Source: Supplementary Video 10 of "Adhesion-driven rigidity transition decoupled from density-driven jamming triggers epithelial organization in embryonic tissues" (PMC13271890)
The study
The authors vary cell density and cell–cell adhesion in the zebrafish blastoderm, using explants, osmotic treatments, optogenetics and morpholinos, and examine tissue mechanics and organisation.

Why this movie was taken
It tests the role of Marveld2a, a protein of tricellular junctions (where three cells meet). The embryo was injected at the one-cell stage with a morpholino (MO) against marveld2a; its blastoderm was then cut off at high stage and cultured as an explant (labelled "Marvel MO explant"). Magenta: cell membranes (α-catenin-citrine). Green: interstitial fluid (injected dextran-647). Light-sheet 3D projections. Left panel: time-lapse, one frame every 20 min, 0 to 200 min, corresponding to about 30%–75% epiboly. Middle and right panels: rotating views of single time points, 0 min and 140 min (about 60% epiboly); changes there come from rotation, not time. Scale bars 100 µm.

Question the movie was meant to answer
How are the interstitial fluid and the cells arranged over time in an explant with reduced Marveld2a?

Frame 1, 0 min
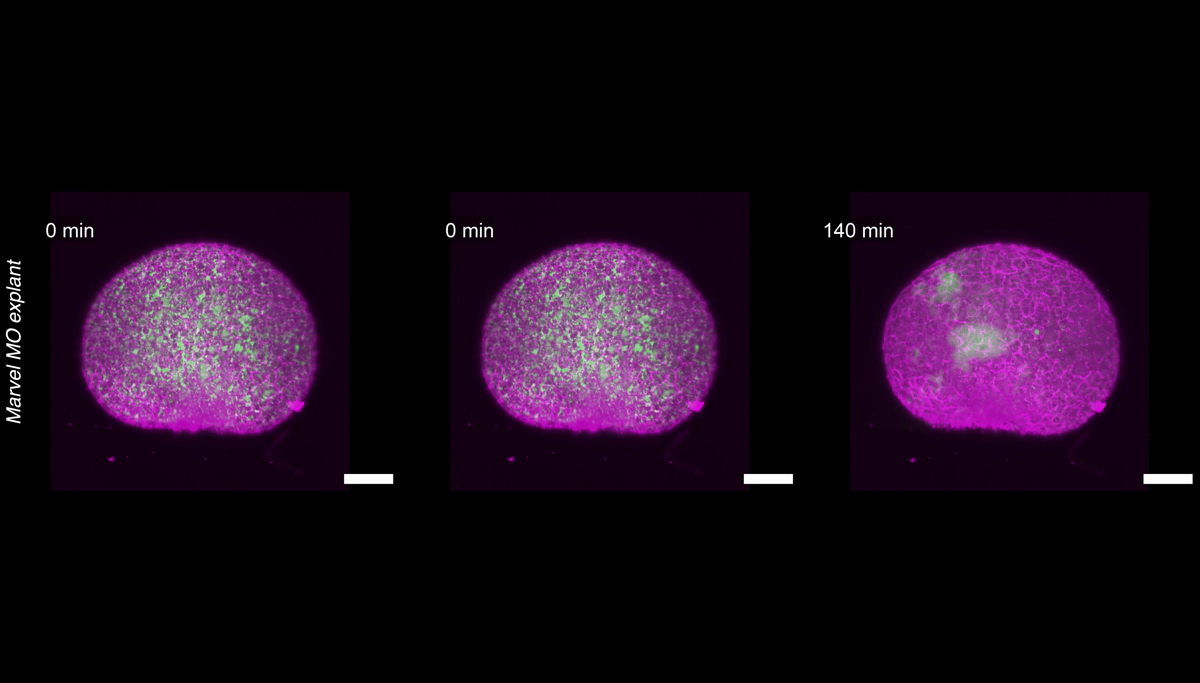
This explant is a zebrafish blastoderm freed from its yolk: loosely packed deep cells probably still largely covered by an epithelial enveloping layer, with interstitial fluid in the gaps between them. Deep cells adhere through E-cadherin, which α-catenin couples to cortical actin, so the α-catenin-citrine label outlines cells and their contacts, while dextran reports the fluid. Adhesion and cortical tension set how far contacts spread, and thus whether gaps stay open where three cells meet. Marveld2a is a protein of these tricellular junctions (tricellulin in other epithelia, where it helps seal the corners). Reducing it asks whether corner sealing governs where fluid collects as the tissue packs.

At 0 min (about 30% epiboly), the fluid is split into many small pockets scattered among the cells across much of the dome-shaped explant, as expected if deep cells still leave gaps at many corners. The 140 min view, shown alongside, already differs: fluid lies in a few broad patches, one large and apparently beneath surface cells, while elsewhere cell outlines abut with only isolated droplets. Fluid has therefore been redistributed by then, perhaps squeezed out of closing gaps and pooled, though loss or dilution of dextran could contribute. Without a control here, the morpholino's effect cannot be judged.

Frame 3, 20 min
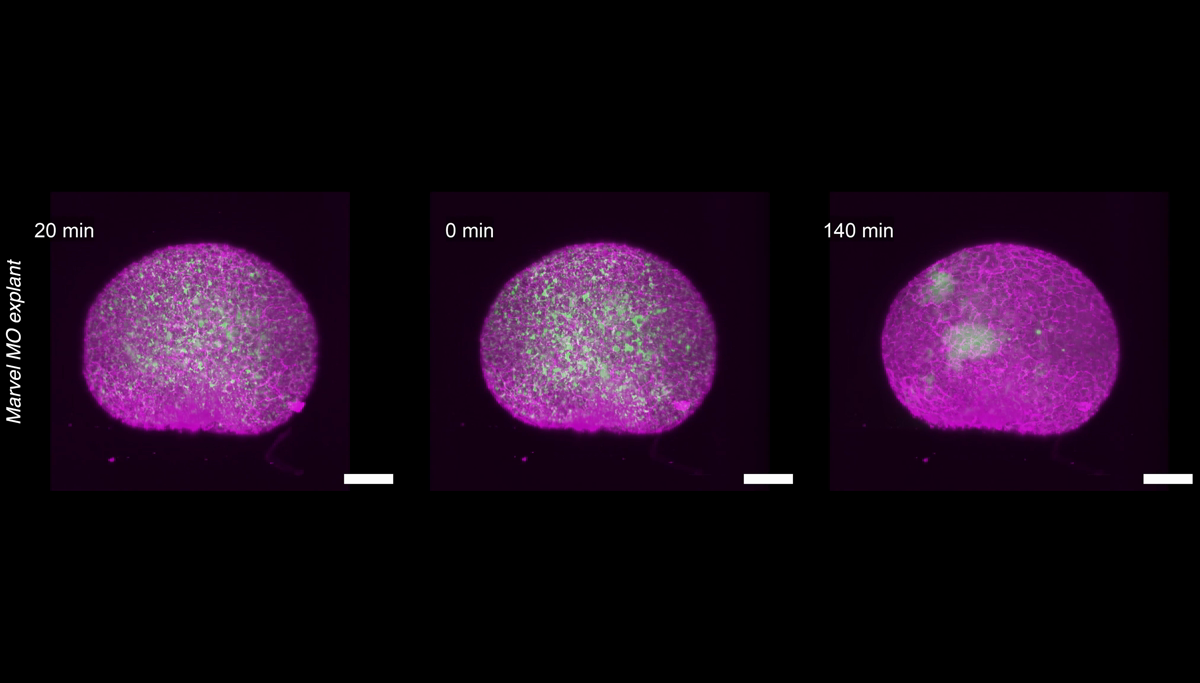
The interstitial fluid is still divided among many gaps between the deep cells, but over these 20 minutes the pockets have become smaller and fainter. The larger, brighter dextran-filled spaces seen at 0 min have given way to a finer speckle across the same region, while the explant's domed outline has barely changed. The likeliest reading is that deep cells are extending their contacts and narrowing the spaces at their corners, perhaps helped by divisions that produce smaller cells with finer gaps between them. Dilution, uptake or bleaching of dextran could also dim the pockets, so the fall in signal does not by itself measure lost fluid.

No broad pool like those at 140 min is visible yet in the time-lapse. Shrinkage of the small pockets therefore comes before visible pooling, at least on the side in view. Frames 20 minutes apart cannot show whether individual pockets closed, merged or drained through connected gaps.

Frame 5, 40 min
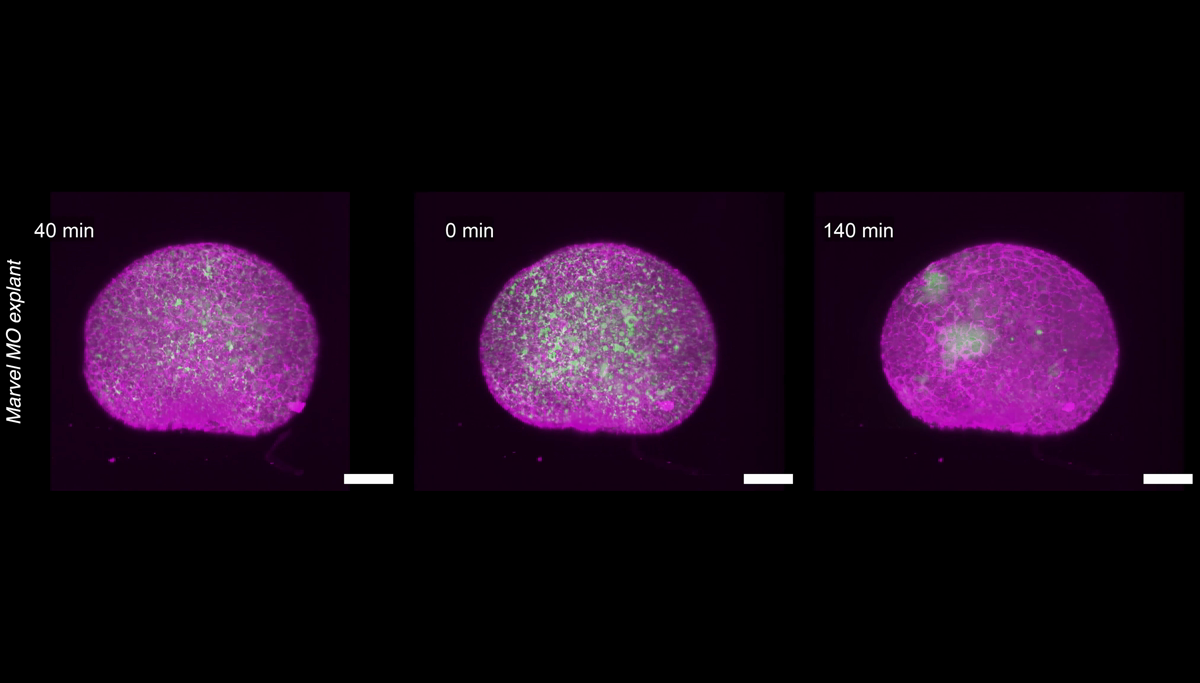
The deep-cell tissue continues to lose its small fluid pockets between 20 and 40 min: the dextran speckle thins further, leaving scattered bright spots mostly in the middle and upper dome. The explant's outline hardly changes, so the fluid spaces are being reorganised without obvious change in overall tissue shape. Deep cells are probably still spreading their contacts and closing their corners, pushing fluid into any connected gaps that remain. Corner closure would then not need normal Marveld2a levels, although knockdown strength is not shown and dextran dimming remains an alternative.

No broad pool has appeared on this side. In the rotated 140 min view, large polygonal outlines that look like flat enveloping-layer cells overlie the main fluid patch. As that view turns, however, these surface cells sweep past about three times as far as the patch does. The patch must therefore sit well inside the explant, nearer the rotation axis, rather than directly under the surface layer. Fluid later collects among the deep cells, as an internal lumen would.

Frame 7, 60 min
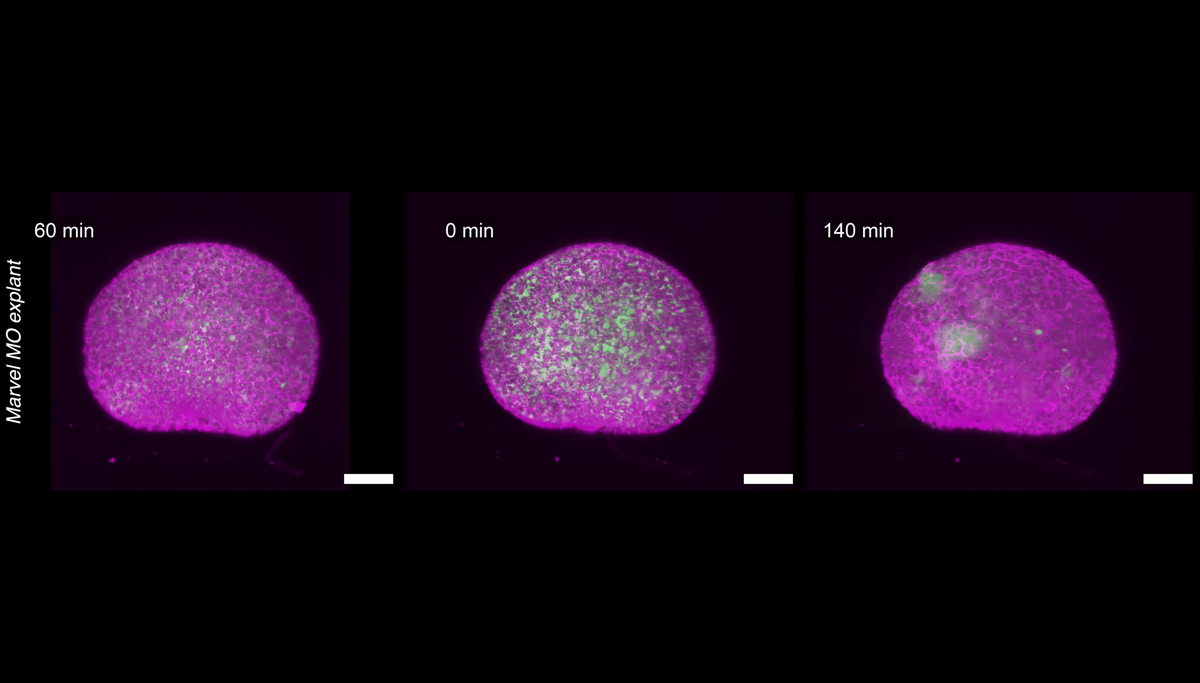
The deep cells keep closing the small spaces between them from 40 to 60 min, with no clear sign of slowing: the part of the explant occupied by bright dextran falls from about 10% to 5%, a larger proportional loss than in either earlier interval. What remains is a finer, dimmer speckle with a few brighter spots around the middle of the dome, one of them already a compact droplet. If contact spreading drives this, tension has not yet stalled it, although dextran loss or dilution could add to the fall.

The loss is no longer uniform. A loose cluster of gaps near the lower margin stays brighter than its surroundings, so fluid may be lingering or beginning to gather there, but no broad pool has formed on this side. The explant keeps its rounded outline. The rotated 0 min view shows bright pockets across another aspect too, so the dispersed starting state was widespread rather than local. At 140 min the fluid remains concentrated in a few patches from this new angle, supporting real regional pooling. Whether such a pool had begun to form deep in the tissue by 60 min cannot be seen here.

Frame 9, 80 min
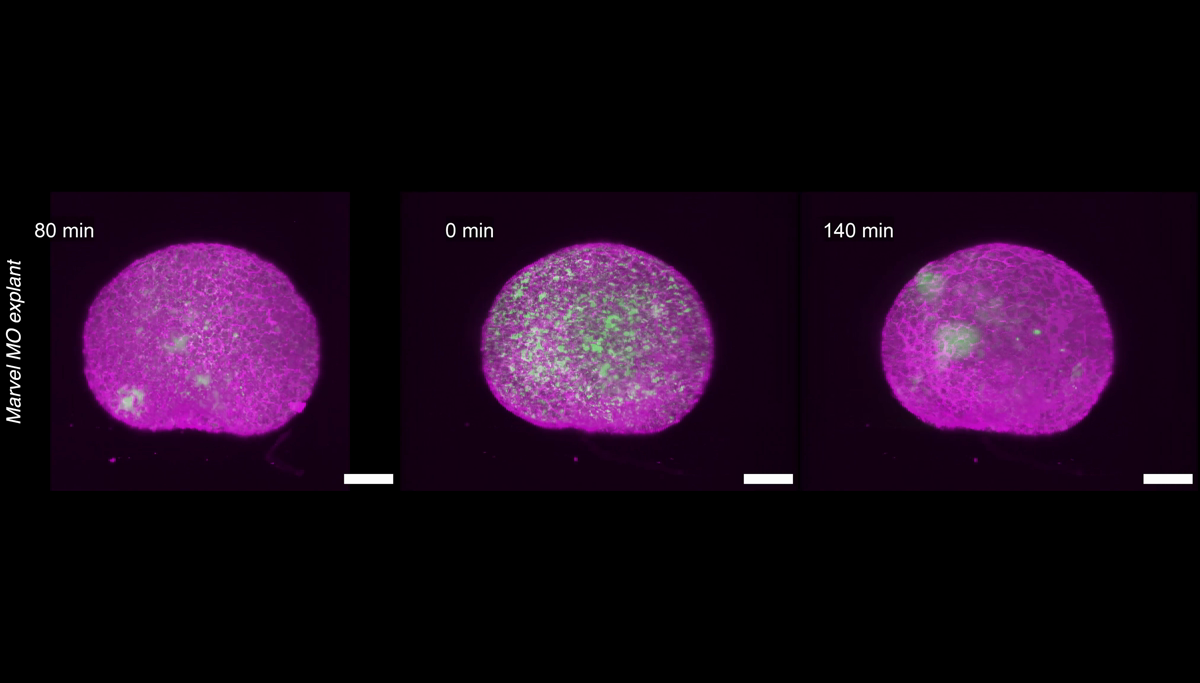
The explant has begun to gather its interstitial fluid into pools. Between 60 and 80 min the fine dextran speckle largely disappears, and three local patches appear on this side, the brightest near the lower edge and two smaller ones toward the middle. The marginal patch forms where a cluster of brighter gaps had lingered at 60 min. Fading or dilution alone would not create bright patches, so real fluid redistribution now looks more likely, and it follows the shrinkage of small pockets.

Deep cells probably close their remaining corners and push fluid through connected gaps into a few weaker sites. Once a pool is larger, its lower pressure can draw in fluid from smaller pockets, as proposed in coarsening models of early-embryo cavities (PMC8445475). Pools rising from deeper tissue could also look sudden at this frame interval.

The α-catenin signal rises only slightly, about 2%, too little to show denser contacts by itself. The outline barely changes, so pooling needs no large change in explant shape. Corner closure and pooling both proceed despite the morpholino. In the companion control-morpholino explant, one broad central pool is already present by 80 min, whereas the pools here are small and scattered; one explant of each kind cannot show how typical that difference is.

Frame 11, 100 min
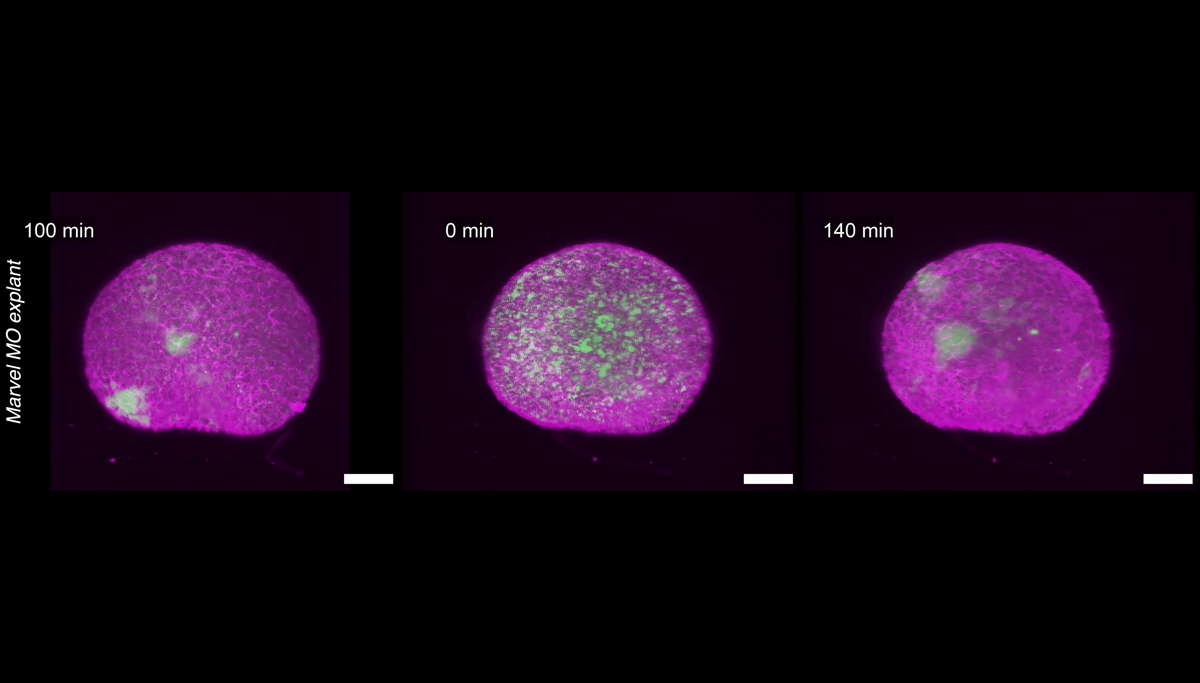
The explant's fluid pools are now coarsening: between 80 and 100 min the two larger pools grow while the smallest fades. The pool at the lower margin fills from a broken, ring-like patch of about 3,100 µm² into a nearly continuous one of about 5,600 µm² in projection, and the central pool becomes broader and brighter. The third pool, below the centre, dims to a diffuse haze. This fits fluid draining from small pools into larger, lower-pressure ones through connected gaps, although the third could instead have sunk deeper, where scattering blurs it. A faint patch also appears higher on the dome, so collection is not confined to the existing sites.

α-catenin-lined cell outlines overlie the central and marginal pools, but a projection stacks surface cells over whatever lies below them, so this does not place the fluid just under the enveloping layer. The 140 min view has now turned about 50°, and its main pool has moved much less than the surface cells, as a cavity well inside the tissue should. The α-catenin signal drops by about 7% overall, much as it does at the same step in the companion control-morpholino explant, so it is probably an imaging change rather than loss of contacts. A few isolated droplets persist nearby, so not every pocket drains readily into a pool.

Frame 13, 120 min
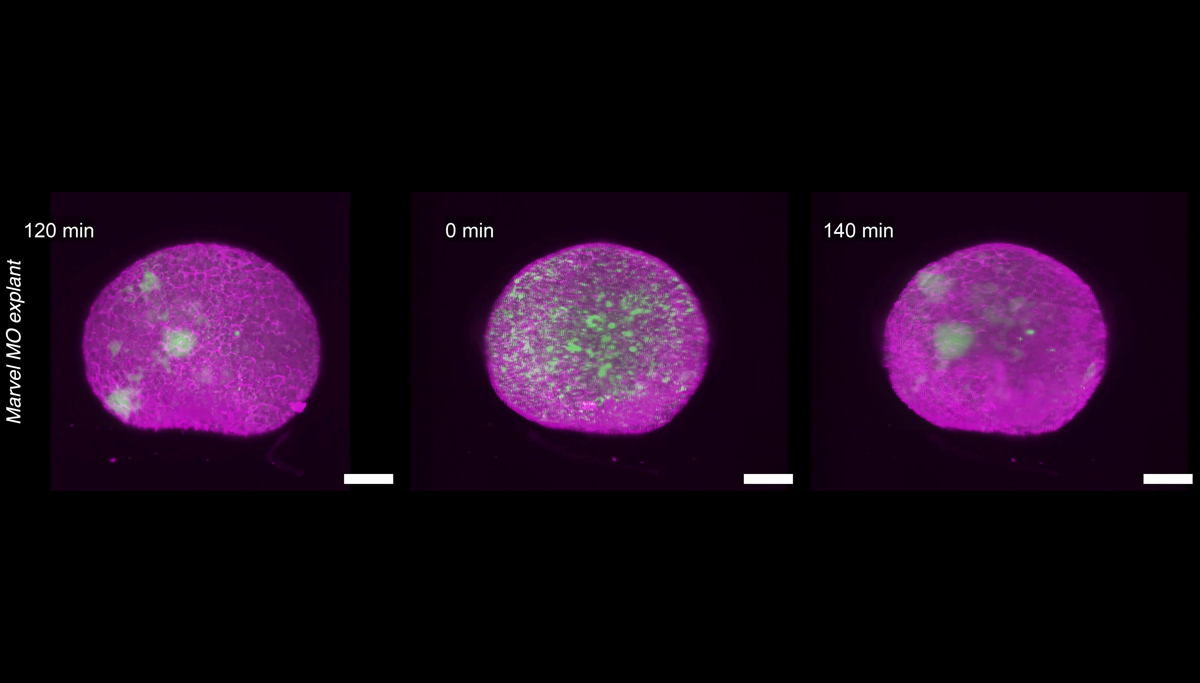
The explant keeps collecting fluid, but it now does so at more sites rather than in one dominant pool. Between 100 and 120 min the faint patch high on the dome becomes a distinct pool, a smaller one appears between it and the margin, and the central pool broadens by about half, to roughly 5,900 µm² in projection. The marginal pool, the largest at 100 min, instead shrinks by about a third, so simple flow from small pools into large ones, as I suggested at 100 min, is not the whole story. Local differences in cell adhesion or tension probably help decide where fluid can part the tissue. The marginal pool may also have drained partly into its neighbours, or shifted around the edge out of view.

The polygonal α-catenin mesh of surface cells changes little in contrast, so the surface layer gives no sign of being remodelled over the growing pools. At least one isolated droplet remains beside the central pool at steady brightness, perhaps cut off by closed contacts. The explant's outline holds, so the fluid is still being rearranged within a nearly constant shape.

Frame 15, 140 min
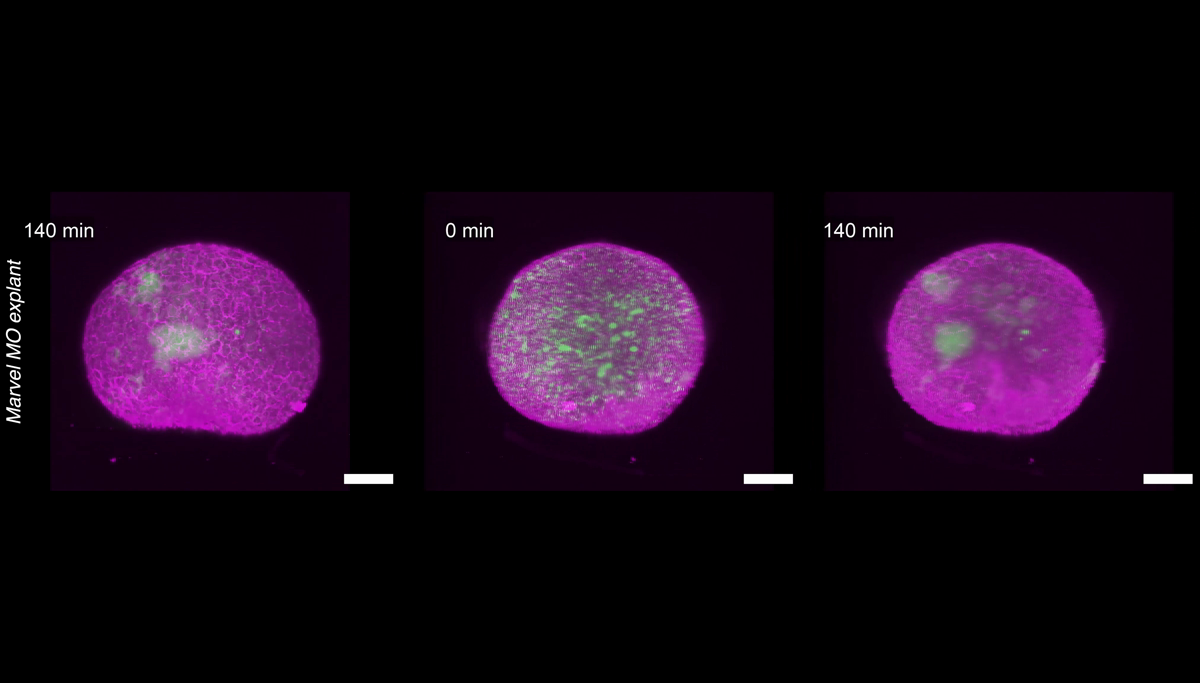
The explant has consolidated its fluid into two main pools between 120 and 140 min. The central pool spreads well beyond its earlier edges, to roughly 11,000 µm² in projection, and the one high on the dome about doubles its area with a looser outline. The marginal pool disappears, leaving at most a small patch and faint haze, and the small pool between them also fades. Transfer into the two growing pools through connected gaps fits this pattern, so coarsening regains support after the more mixed picture at 120 min. The marginal fluid could instead have leaked out near the cut edge, if the covering there is incomplete, or moved deeper.

The 140 min rotation, now contemporaneous and turned about 70°, shows the central pool as a rounded body well inside the explant, far from its surface. It can therefore widen without bulging the outline, probably by parting deep cells while others close up elsewhere. Pool position is not fixed: tissue near the margin can apparently close again after being parted. The same view shows fainter patches and a compact droplet, so pooling remains incomplete.

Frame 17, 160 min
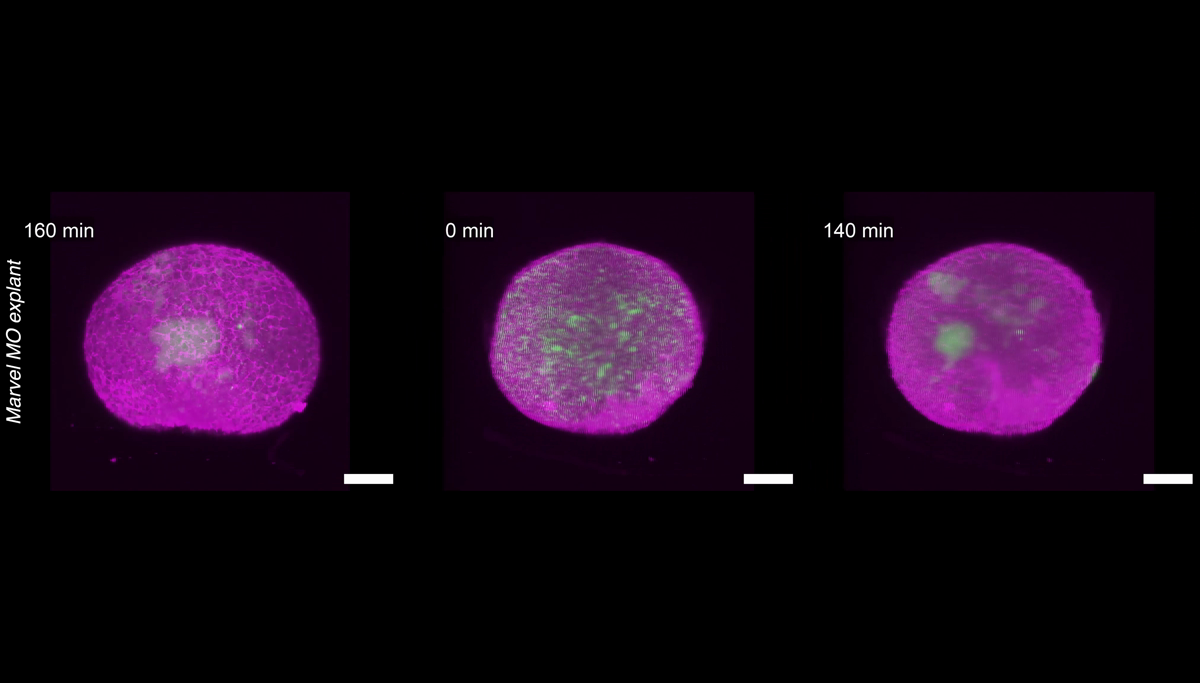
The explant now holds most of its visible fluid in one dominant pool. From 140 to 160 min the pool high on the dome breaks into faint patches while the central one widens slightly, by about 10%, so coarsening continues but slowly. The central pool also looks paler and more even, which suggests that it is thinning along the line of view or that the dextran is being diluted. Its growing area therefore does not prove a gain in volume.

Faint patches beside and below the central pool, and the persistent droplet, show that drainage remains incomplete. The α-catenin signal rises by about 6% where the upper pool was, roughly twice the average rise, so cells there have probably closed back together, although the fluid could instead have sunk deeper.

The 140 min view, now turned about 80°, separates two kinds of fluid. One small patch on another face appears edge-on as a thin crescent at the surface, probably just beneath the enveloping layer. The main pool is instead a compact body some 80 µm thick, with roughly 100 µm of tissue between it and the nearest surface: an internal lumen among deep cells.

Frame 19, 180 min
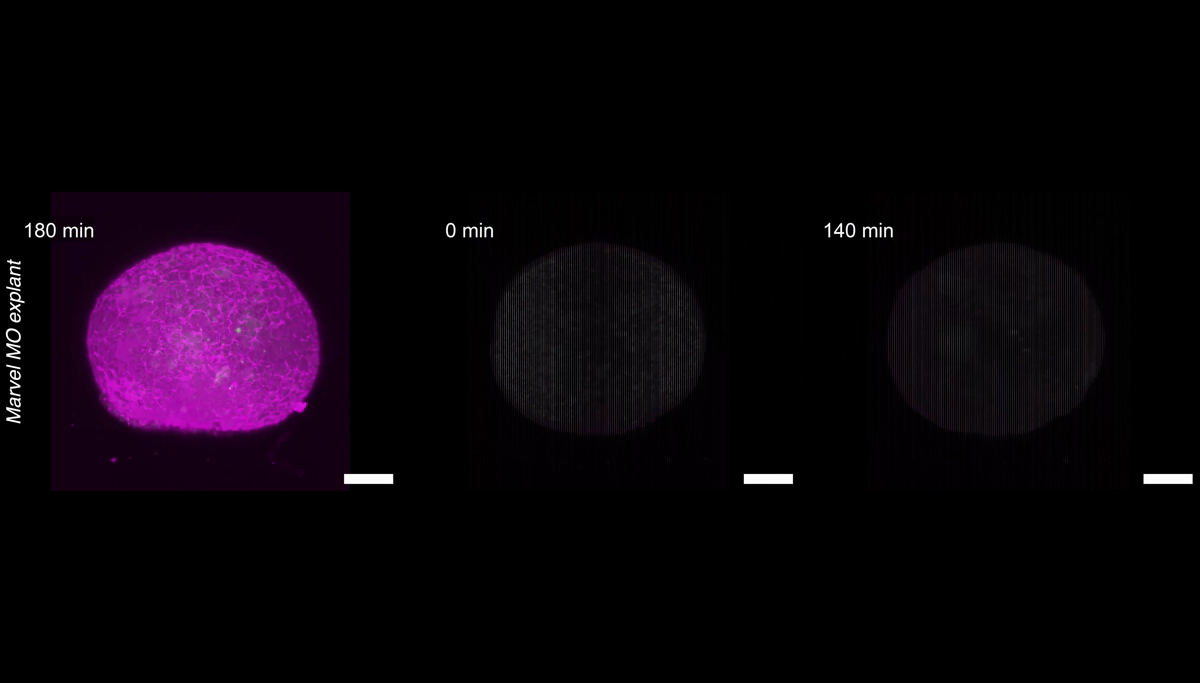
The explant loses its dominant fluid pool from view between 160 and 180 min. The broad central patch breaks down into a faint haze, with only small remnants beside and below it, and no comparable pool replaces it. Coarsening has therefore not ended in one stable reservoir. In the companion control-morpholino explant the single broad pool persists through this interval, dimming only by about a tenth, so the collapse here is not simply what every explant does at this stage.

The cells around the pool have probably come back together, spreading the fluid thinly through the gaps between them or pushing it elsewhere. Leakage through the surface or cut edge is also possible. In other epithelia tricellulin helps block macromolecules at cell corners (PMC8010963), so reduced Marveld2a could favour leakage, but nothing here shows fluid escaping. The persistent droplet keeps its brightness, so bleaching alone cannot explain the loss, although dextran in the pool could have been diluted separately.

α-catenin outlines run across the place where the pool lay, as expected if tissue has closed, but their brightness hardly changes and many belong to surface cells above it. The outline hardly changes. The rotated views fade out as a display effect, so they cannot show where the fluid went.

